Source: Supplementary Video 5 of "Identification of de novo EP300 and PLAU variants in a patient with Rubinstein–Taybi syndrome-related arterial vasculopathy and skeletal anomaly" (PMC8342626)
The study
The authors sequenced the genome of a patient with skeletal and arterial abnormalities, found variants in the genes EP300 and PLAU, and used translation-blocking morpholinos (MOs) in zebrafish to test what these genes do in the intersegmental vessels (ISVs) of the trunk.

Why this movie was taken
It is one of a set of four recordings of blood flow (control MO, ep300a MO, plaub MO, and both MOs together). This one is a live, anaesthetised Tg(gata1:dsred) larva at 3 days post-fertilization, injected at the one-cell stage with ep300a and plaub MOs together and embedded in agarose. Red blood cells express a red fluorescent protein, shown here in red to orange on black; the vessel walls are not labelled. Single panel, lateral view of the trunk, dorsal to the top and anterior to the left, confocal microscope. The black bands at the left and right are only padding. The methods state that blood flow was recorded for 30 s; no clock or scale bar is visible in the frames seen.

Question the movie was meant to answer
How do red blood cells behave in the ISVs of a larva injected with both MOs?

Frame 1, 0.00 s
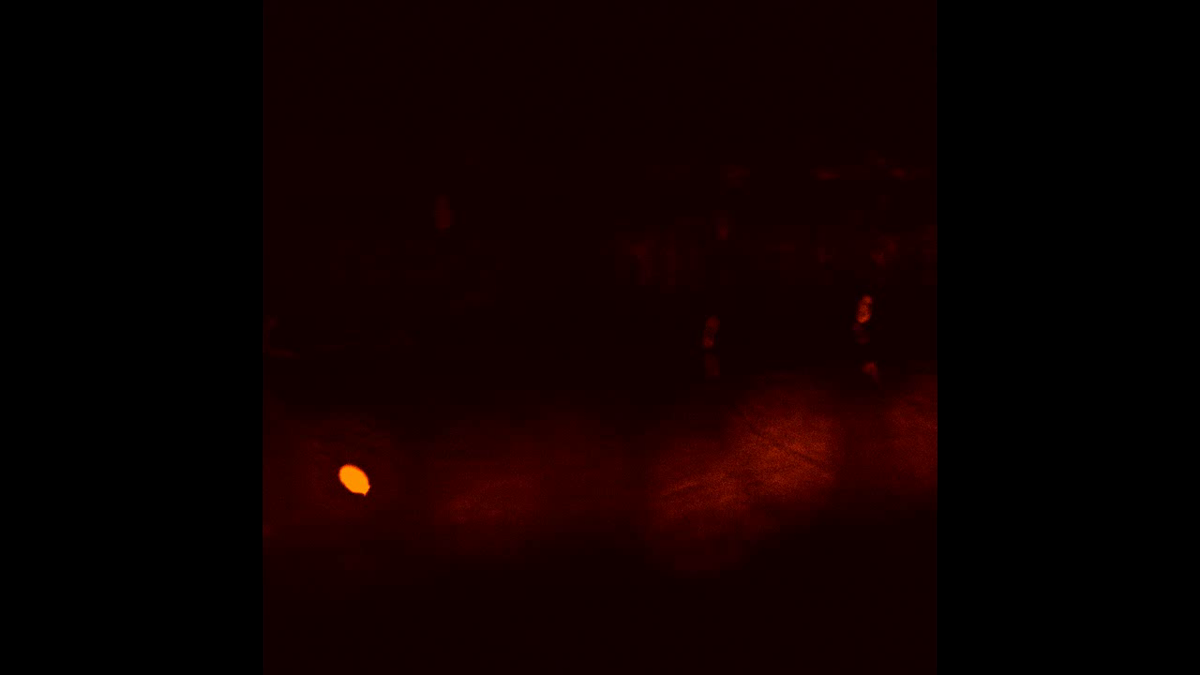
In this 3-day zebrafish trunk, blood leaves the heart through the dorsal aorta and returns through the cardinal vein below it. Between the muscle segments, intersegmental vessels (ISVs) link these axial vessels to the paired longitudinal vessels along the back. In a normal larva, arterial ISVs carry blood dorsally and venous ISVs return it, with each heartbeat pushing red cells along, often in single file. Because gata1 drives DsRed in the erythrocytes, the cells trace perfused lumens, while an empty or closed vessel stays invisible.

The morpholinos should reduce Ep300a, a histone acetyltransferase that co-activates transcription, and Plaub, a urokinase-type plasminogen activator linked to matrix breakdown. The movie asks whether red cells still pass through ISVs when both are reduced.

At this moment, few erythrocytes occupy the ISVs: short dorsoventral files of elongated cells lie in two posterior segments, probably moulded by narrow lumens, with a fainter one further forward. Weak spots near the back may be cells in the dorsal longitudinal vessel. The broad ventral haze is probably out-of-focus blood in the axial vessels or tissue autofluorescence, and the single intense anterior body could be a lodged cell. Sparse cells suggest poor perfusion, but one frame cannot separate stalled cells from flowing ones.

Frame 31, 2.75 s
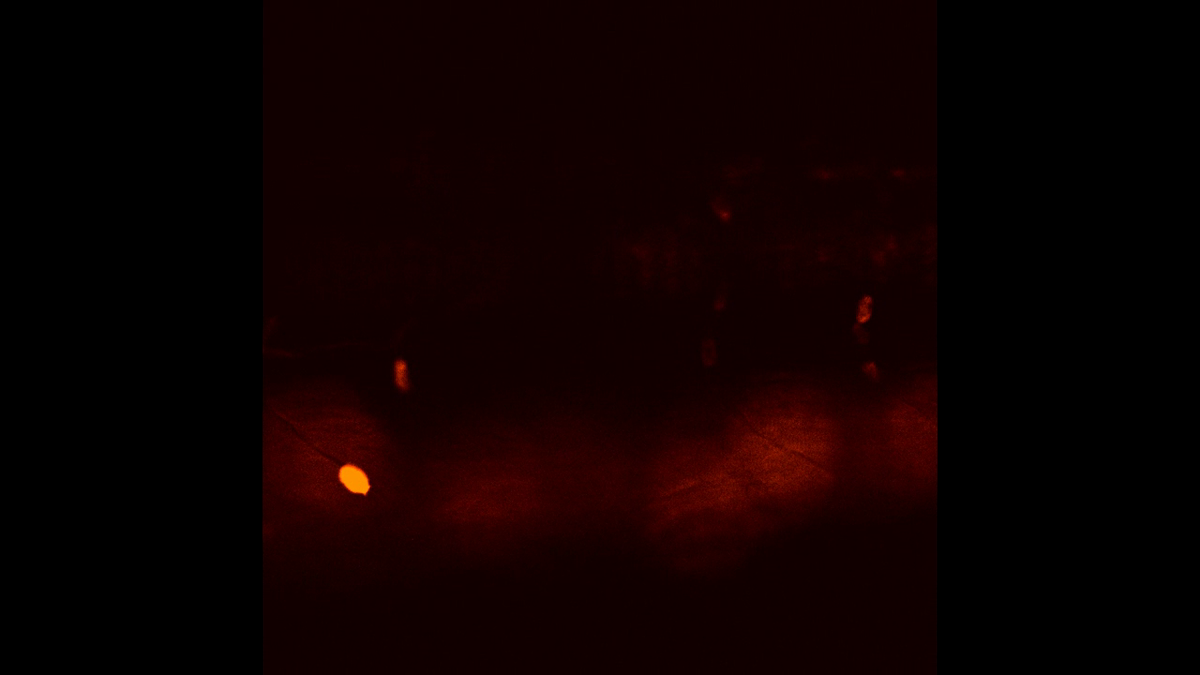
The larva moves blood through some ISVs, but unevenly. In the nearer of the two posterior vessels, erythrocytes drift ventrally one behind another, by roughly a cell length per second. The leading cells leave the vessel toward the axial vessels while others follow from above, so this is probably a venous ISV draining to the cardinal vein.

In the most posterior vessel, the elongated cells hold the same positions throughout, so its column has stalled. A narrowed or blocked lumen, or a poor connection at one end, could do this; unlabelled walls leave the cause open.

Further forward, the anterior ISV is paused for most of this period and then restarts. The faint cell seen high in it creeps dorsally by about half a cell length within the first 0.7 s, then hardly moves, with a second, dimmer cell held below it. At about 2.1 s the upper cell moves on dorsally and the lower one leaves its place; from about 2.4 s a new erythrocyte enters just above the axial region and climbs. Dorsal flow makes this probably an arterial ISV, with a supply that stops and starts. The intense anterior body stays fixed, so it is not circulating.

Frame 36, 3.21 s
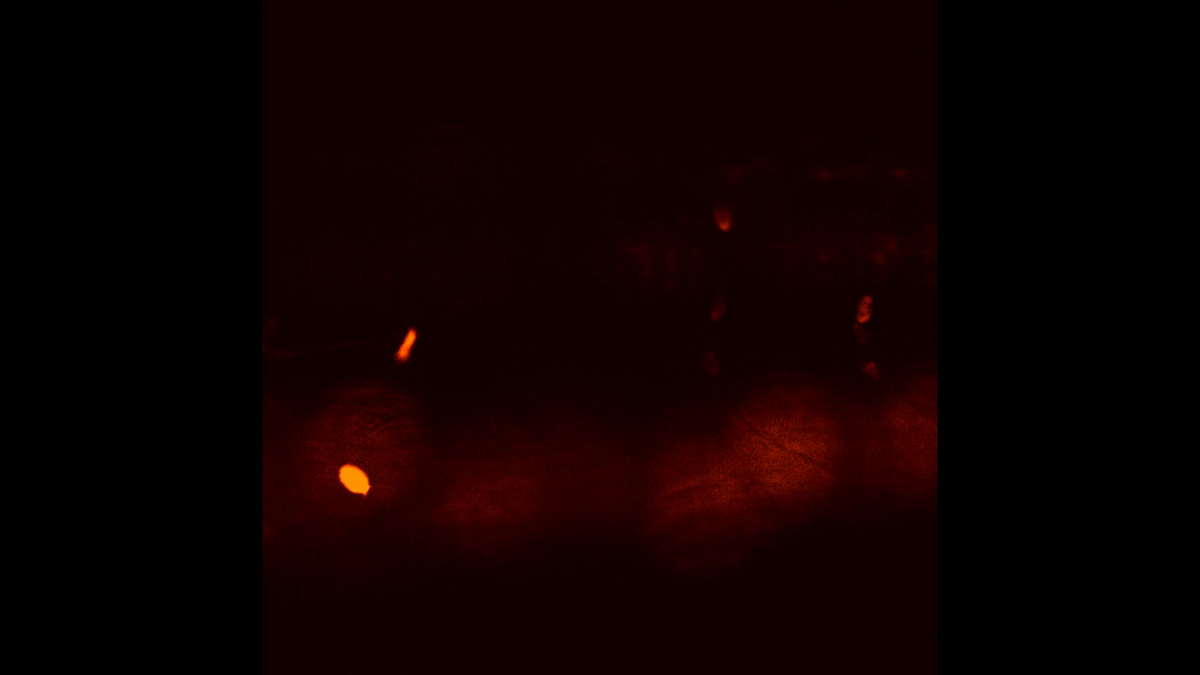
The anterior ISV is carrying blood dorsally, which strengthens its reading as arterial. Its single erythrocyte climbs about one cell length in under half a second, the fastest ISV transit in this interval. As it rises, its leading end tilts tailward first and the rest follows, and the cell becomes narrower and rod-like. The deformable cell is probably following a bend in a tight lumen, though turning on its own axis would look similar. No second cell follows it in, so supply here remains sparse.

In the nearer posterior ISV, the three visible cells advance ventrally together by only a fraction of a cell length, as expected for cells sharing one slow venous column. Cells in the most posterior ISV stay in place, so flow there remains stalled.

Ventrally, the anterior hazy patch shifts tailward while the intense body beside it stays put. This is probably out-of-focus blood moving along the dorsal aorta, although moving gut or yolk tissue is possible.

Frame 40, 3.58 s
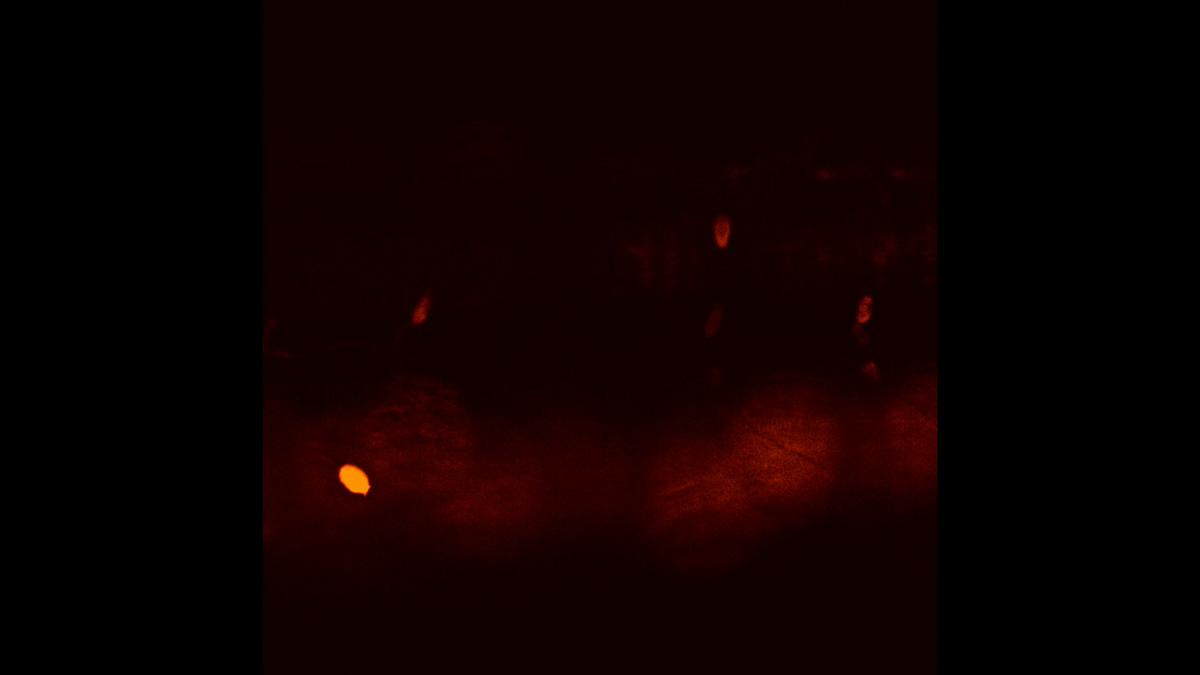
Flow in the anterior ISV is steady: the single erythrocyte climbs about one cell length in roughly even steps, tilted tailward. It dims from its leading end backward, so the vessel is probably carrying it out of the optical section rather than stopping it. The earlier cell that faded just above fits the same route. No second cell enters behind it.

In the nearer posterior ISV, the three visible erythrocytes advance ventrally by similar amounts, about half a cell length or less, so the venous column still drains slowly. The uppermost shows more of its elongated body as it descends into focus, while the lowest fades near the axial vessel. Cells in the most posterior ISV remain stalled.

The anterior ventral patch keeps moving tailward as one rounded unit at a pace close to that of the ISV cell. This weakens the earlier aortic reading, since aortic blood normally runs much faster; a single defocused cell or moving deeper tissue is as likely.

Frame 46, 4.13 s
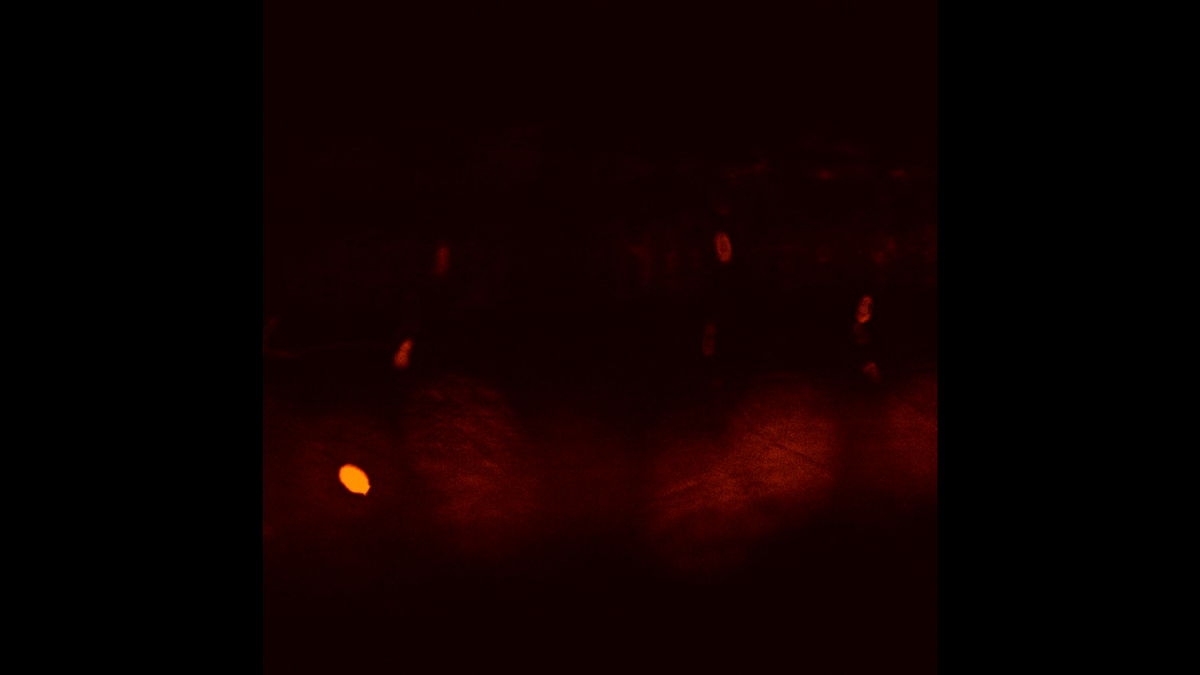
The anterior ISV is still being fed. A second erythrocyte enters just above the axial region by 3.76 s and climbs roughly one cell length by 4.13 s, about three cell lengths behind the first. Where the first cell tilted tailward, the second now tilts too, which favours a bend in the lumen over cells turning on their own. The first cell climbs more than a cell length, slows somewhat and swings back to dorsoventral. It dims but stays visible, so it has not left the optical section as expected. Supply here is sparse rather than exhausted, and flow remains dorsal.

In the nearer posterior ISV, the two clear cells descend by about half a cell length, and a faint trace above them may be another arriving. The most posterior column remains stalled.

The rounded ventral patch keeps moving tailward while fine streaks within it barely move, probably light from a defocused, slow erythrocyte passing behind stationary tissue.

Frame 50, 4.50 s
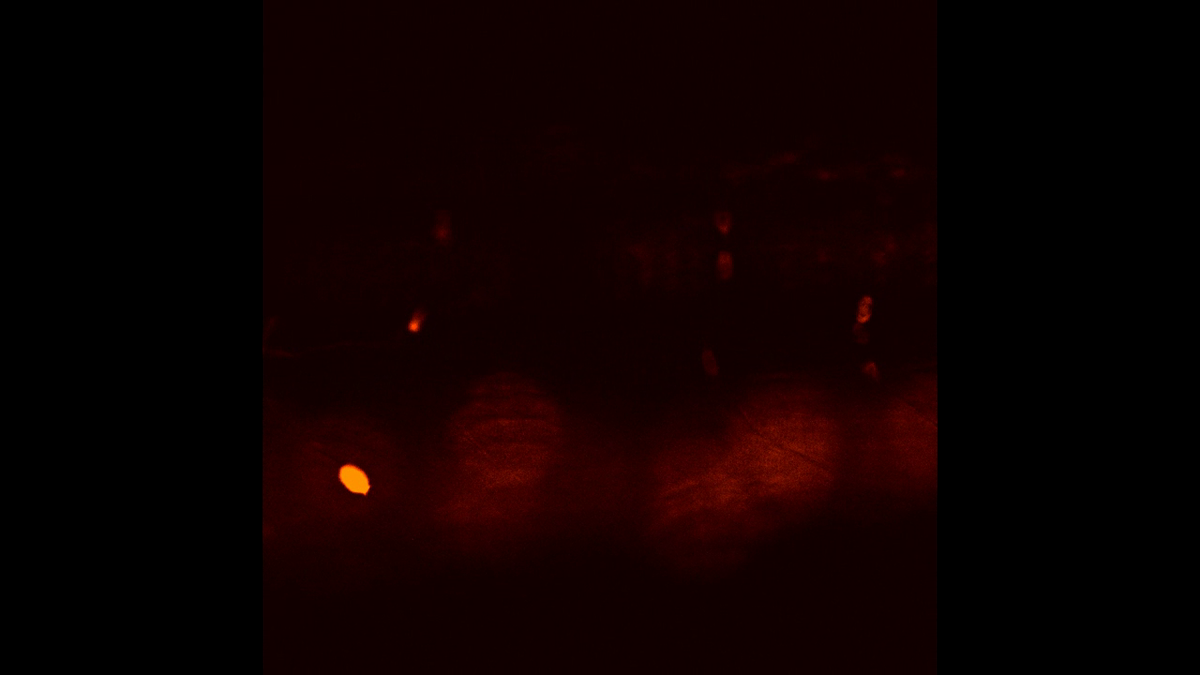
Both anterior ISV erythrocytes climb together by about one cell length, so this arterial vessel keeps one slow, steady flow and their spacing barely changes. The second cell now narrows and brightens, then dims from its leading end, as the first cell did at this level. A repeat at the same place points to the vessel rather than to either cell. Here the lumen probably bends in depth and turns the flattened cell more end-on. No third cell enters behind them.

The nearer posterior ISV is still draining: its cells descend by roughly half to three-quarters of a cell length. The faint trace above them is now a distinct erythrocyte close behind, so cells are still arriving from the dorsal side. The lowest tilts tailward as it nears the axial vessel.

Along the back, a faint spot shifts tailward while two others stay fixed, probably a cell moving in the dorsal longitudinal vessel. The most posterior ISV remains stalled.

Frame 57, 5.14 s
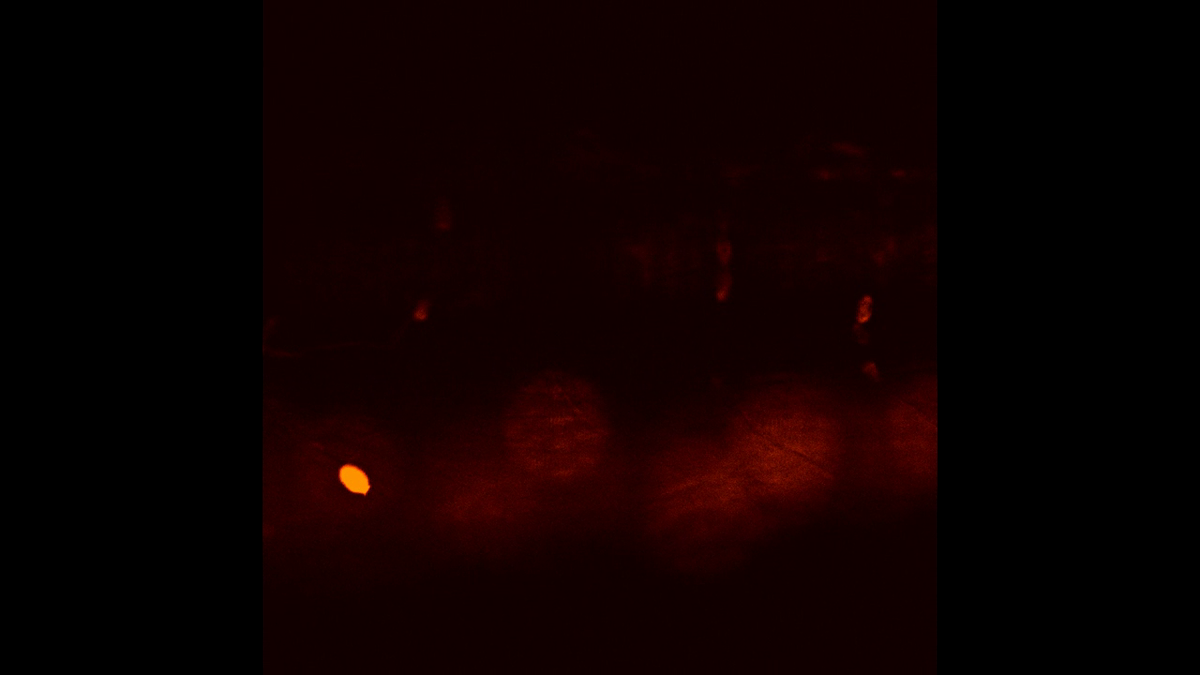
Arterial drive to the anterior ISV weakens. Both erythrocytes rise quickly until about 4.68 s, then creep, covering less than half a cell length in all and ending the steady flow noted earlier. The cells slow together, which suggests falling pressure or changed resistance along the vessel rather than one cell sticking. A pause between heartbeats is possible, but the heart is not in view.

The rounded ventral patch also slows its tailward drift over this period and now separates from the stationary haze as a clean disc. It is probably one defocused erythrocyte in the dorsal aorta, and the shared slowing revives that earlier reading.

The nearer posterior ISV keeps draining: its upper two cells descend by close to a cell length, the trailing one closing the gap, while the lowest fades near the axial vessel. Along the back, an erythrocyte moves tailward past a fixed spot by about two cell lengths, supporting flow in the dorsal longitudinal vessel. The most posterior ISV remains stalled.

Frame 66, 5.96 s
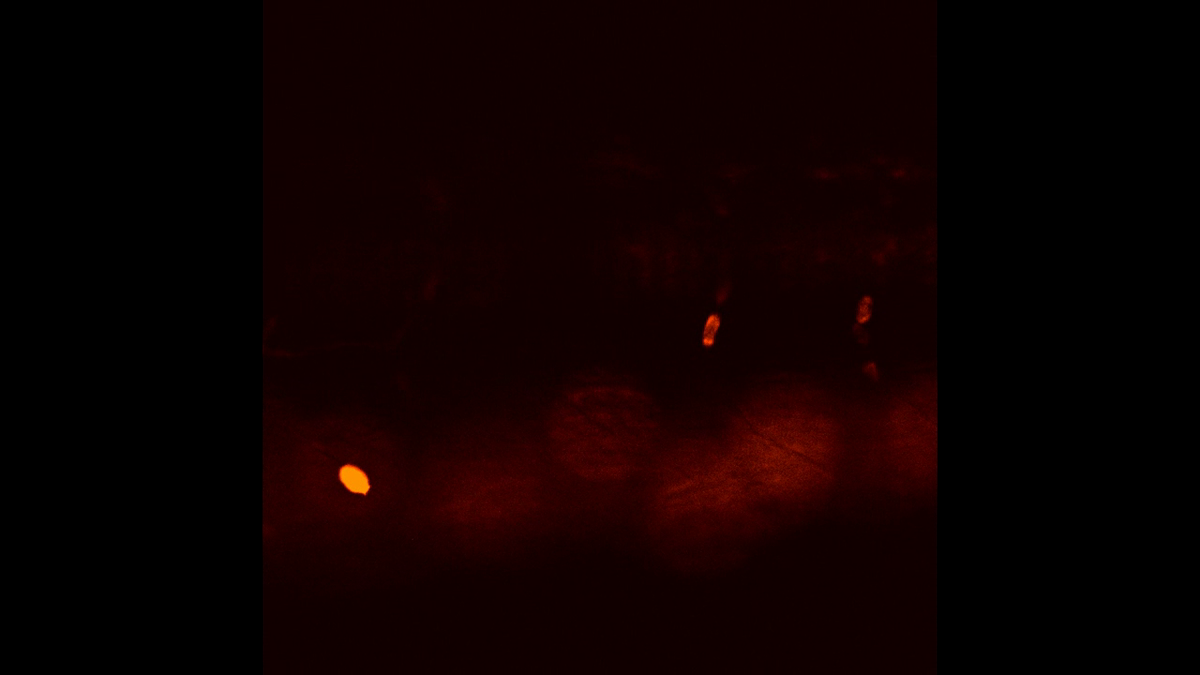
The anterior ISV regains its arterial drive. Its two erythrocytes barely move until about 5.5 s, then climb together, fastest in the last steps, when the lower cell covers most of its roughly one cell length and dims. The defocused disc nearly stops over the same period and then speeds tailward. This shared slowing and restart favours a fall in aortic drive over a local snag. It is unlikely to be an ordinary gap between heartbeats: before the pause the disc advanced in weak surges about every half second, probably beats, whereas the ISV cells stay slow for about a second. A missed or weak beat would fit, perhaps with anaesthesia or poor cardiac output. A faint trace above the axial region may be a third cell entering.

The nearer posterior ISV keeps draining, slower at first, then steady, as expected if resistance upstream of a vein damps the pulse. Its leading erythrocyte descends just over a cell length and tilts as it comes sharply into focus, while another follows behind. The dorsal longitudinal cell edges tailward and disappears by 5.96 s. The most posterior ISV remains stalled even as the drive returns, which favours a local obstruction.

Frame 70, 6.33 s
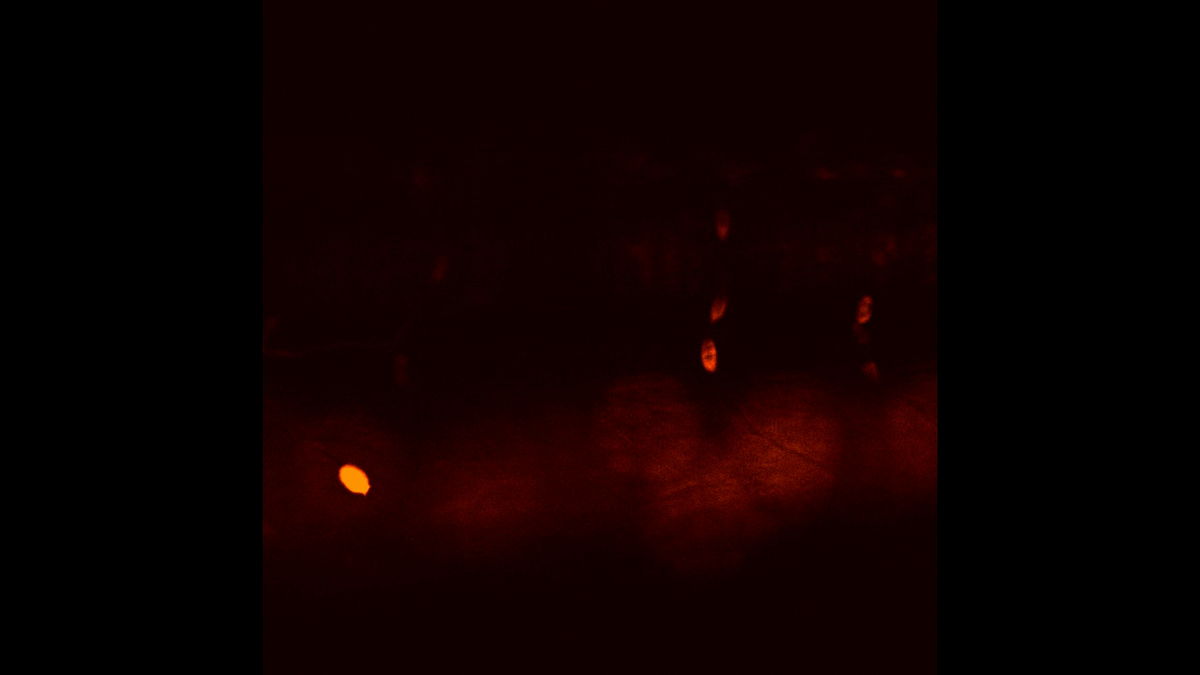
Arterial and venous ISVs now run together under the restored drive. The faint trace above the axial region proves to be a third erythrocyte, following the other two dorsally in the anterior ISV, so supply there remains sparse but continues. The middle cell climbs about half a cell length with its tailward tilt, while the highest rises and veers headward, probably nearing the dorsal longitudinal vessel. The defocused disc also moves tailward faster than any ISV cell, as expected of aortic blood. All motion halts in the first step, probably a repeated frame rather than a heartbeat pause.

The nearer posterior ISV drains three cells: the leader descends about three-quarters of a cell length and the two behind about half, brightening as they come. The upper lumen probably slopes through depth, so part of their travel is hidden. The leader turns a broader face with a dark centre, probably its nucleus, since fish erythrocytes keep theirs.

The most posterior ISV remains stalled, so the defect is vessel-specific.

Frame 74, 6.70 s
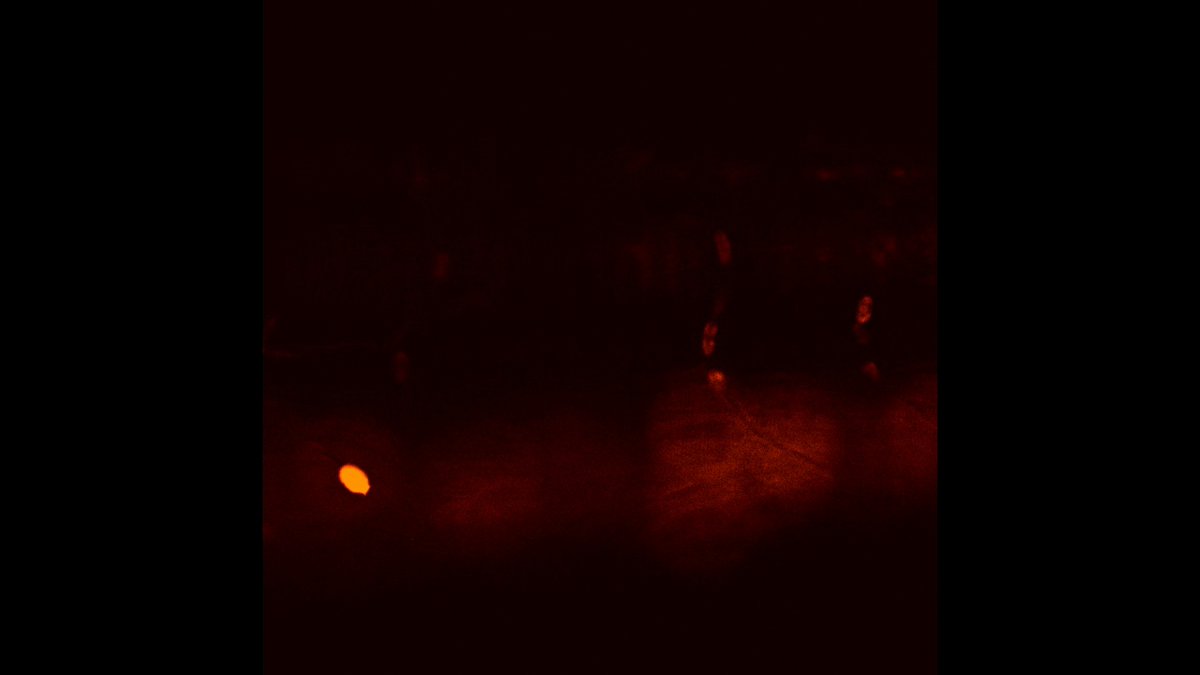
The nearer posterior ISV keeps draining while the anterior ISV nearly stops, so flow differs between neighbouring vessels at the same moment. In the posterior vessel, the leading erythrocyte swings its lower end tailward, then foreshortens to a rounded cap next to the axial region. It probably turns in depth where the ISV joins the cardinal vein. The second cell descends about a cell length into the place the leader left, and the third about three-quarters. A faint erythrocyte emerges between them, which supports a lumen sloping through depth and means some apparent gaps hold out-of-focus cells.

In the anterior ISV, all three cells creep only a small fraction of a cell length. The defocused disc, however, travels tailward about one and a half cell lengths, sliding over the stationary haze. This weakens the earlier idea that aortic pressure alone sets the ISV's pauses; high resistance along that vessel or at its dorsal outlet probably contributes. The most posterior ISV remains stalled.

